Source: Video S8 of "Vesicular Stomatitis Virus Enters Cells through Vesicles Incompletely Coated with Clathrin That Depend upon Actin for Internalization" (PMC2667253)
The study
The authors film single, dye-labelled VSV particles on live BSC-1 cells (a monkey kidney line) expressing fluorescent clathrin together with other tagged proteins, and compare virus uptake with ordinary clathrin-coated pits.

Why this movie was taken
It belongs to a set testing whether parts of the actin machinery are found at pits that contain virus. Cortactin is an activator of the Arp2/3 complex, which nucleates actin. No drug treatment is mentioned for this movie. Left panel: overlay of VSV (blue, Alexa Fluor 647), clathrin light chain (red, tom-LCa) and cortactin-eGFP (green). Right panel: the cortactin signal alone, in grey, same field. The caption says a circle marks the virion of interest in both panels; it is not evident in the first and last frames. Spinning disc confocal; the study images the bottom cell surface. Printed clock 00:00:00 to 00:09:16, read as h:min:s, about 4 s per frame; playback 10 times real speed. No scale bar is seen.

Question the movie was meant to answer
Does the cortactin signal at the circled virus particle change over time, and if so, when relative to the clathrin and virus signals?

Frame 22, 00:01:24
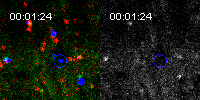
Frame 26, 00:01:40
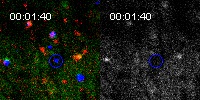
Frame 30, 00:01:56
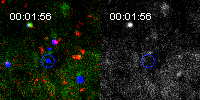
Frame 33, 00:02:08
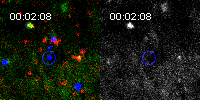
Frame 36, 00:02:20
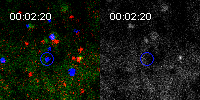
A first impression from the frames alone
One virus-containing coat recruits cortactin twice, about 36 s apart, and loses clathrin only in the second round. The frames show a first cortactin peak at about 76-80 s and weak signal to 108 s. A second, brighter round follows from 112 s, the brightest focus in the field, and is still strong at 128 s. Clathrin and virus persist through the first round. Clathrin drops during the second, and the virus dims soon after. If this is one coat, repeated actin assembly could be retrying closure of a stalled pit, so the cell would sense an unfinished pit and restart. Against one clean uptake, weak clathrin returns at 152-156 s and again from 164 s. Two pits within one resolution-limited spot could also explain it.

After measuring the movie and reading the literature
Weak cortactin pulse before a strong final burst
At one virus-bearing clathrin patch, the actin-regulating protein cortactin rose weakly, fell only part of the way, then flared strongly as clathrin vanished; the patch looks like more than one coat, so this one event cannot show a single pit trying twice to close.

The claim that one pit restarts actin needs a scission marker, resolution of the coat into single pits, and a count over many pits. None can be had from this movie, and the resolution test that could be run came out against a single pit. The evidence is one event.

What is seen: at the top left of Video S8 a virus sits on a clathrin coat present from the first frame. Cortactin stays low for a minute, rises to a first peak at 76 s, falls part of the way, then jumps at 112 s to a burst about twice as bright lasting to 132 s. Both rises exceed noise, the fall between them is not random, and drift, repeated frames and bleed-through do not explain them.

Three details change the meaning. Cortactin holds at 61 units between the peaks, against 26 before. Clathrin begins falling before the second burst, rebounds, then collapses by 136 s. And the object is probably not one coat: a second clathrin spot just below grows, drifts closer and disappears, after which the main coat fits as two lobes in 7 of 8 frames, against 1 of 20 for the circled virus coat. Faint virus and clathrin signals remain after the burst, so uptake itself is inferred.

The source paper reports cortactin building up through virus-pit growth and peaking just before uncoating; its average of 12 pits has a low shoulder before the burst, and its model draws actin building up to one scission. In this movie 2 of 2 virus coats followed to clathrin loss have the large burst, but only 1 of 2 has an earlier pulse: the circled virus does not, which counts against calling the pulse routine. One virus-free clathrin structure does show low repeated cortactin maxima with its coat intact, so early pulses need no virus.

I put the known build-up and burst, on an unusually large patch, at 42% and separate neighbouring coats at 35%; the data do not separate them well. Several vesicles budding from one structure (PMC3062526) is possible. Actin rescue of stalled pits is already proposed (PMC9217951); retry by a single virus pit is not excluded but gets 7%. Retry, sensing, stalling and scission are all untested. The particle is not plotted in the figures viewed and, by the paper's inclusion rule, should not be in its averages. What is left as new is one uncircled example of a discrete early pulse, of low interest by itself.

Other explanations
Two or more neighbouring coats within one blurred spot, each with its own cortactin event: about 0.35 (raised after). For: lower coat lost at 96-104 s; clathrin double in 7 of 8 frames against 1 of 20 in the circled coat; dip, rebound, then loss of clathrin; residual spot at the right lobe. Against: pulse 1 is about 5.5 px from the lower coat, so not that coat's own burst; two lobes are fitted clearly only after pulse 1; virus, clathrin and cortactin shift 1-2 px down together at frame 29, as one object would.

Non-terminal budding from one large clathrin patch, first pulse for another vesicle: about 0.12. For: several scissions per structure are known (PMC3062526). Against: no scission marker; no clathrin step until 20-30 s after pulse 1.

The reader's idea, one stalled pit sensing failure and restarting actin: about 0.07. For: partial fall with virus and most clathrin still there, then a stronger burst at loss. Against: incomplete dip, double coat, n=1, sensing untested.

Artefact (focus, drift, bleed-through, noise): about 0.02. Remaining about 0.02: other.

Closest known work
Nearest: PMC2667253 (source; passages and figures opened). Same cells, probe and movie; low cortactin then a terminal burst at virus pits. Left as new: only that one uncircled particle has a discrete, partly decaying pulse 40-52 s before the burst.
PMC2947997 (passages opened): VSV with cortactin-eGFP, n=21; burst in the final stages of uptake; no repeated rounds in the passages read.
PMC3062526 (passages opened): about half of scissions are non-terminal, one structure can host several; no virus, NIH-3T3 cells.
PMC9217951 (passages opened): branched actin mainly at stalled pits, proposed to rescue them, which is the reader's mechanism in print; it counted dynamin peaks and kept only single-peak sites; no virus.
PMC2731173 (passages opened): cortactin at plaques rises with growth and peaks just before uncoating.
PMC3323523 (abstract only): dynamin-actin feedback.

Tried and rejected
Bleed-through, drift, focus and repeated frames: rejected. Pulse 1 as the lower coat's own burst: rejected by position. Clean return to baseline between rounds: rejected. Two-lobed fit as a generic fitting artefact: largely rejected by controls (1 of 20 frames on the circled coat), though 21% of other spot-frames, some of them crowded, also pass. Pulse 1 as random fluctuation: rejected, permutation p=0.002. Cortactin offset to the right of the virus (1.4-2.1 px): not used, because the circled event shows about 1.2 px with wide scatter. Failed runs: first peak search (rerun as); central-virus trace jumped to the circled particle, and its rerun lost the virus at frames 25-82, so it is no longer used as evidence; S3 dynamin trace returned no output.

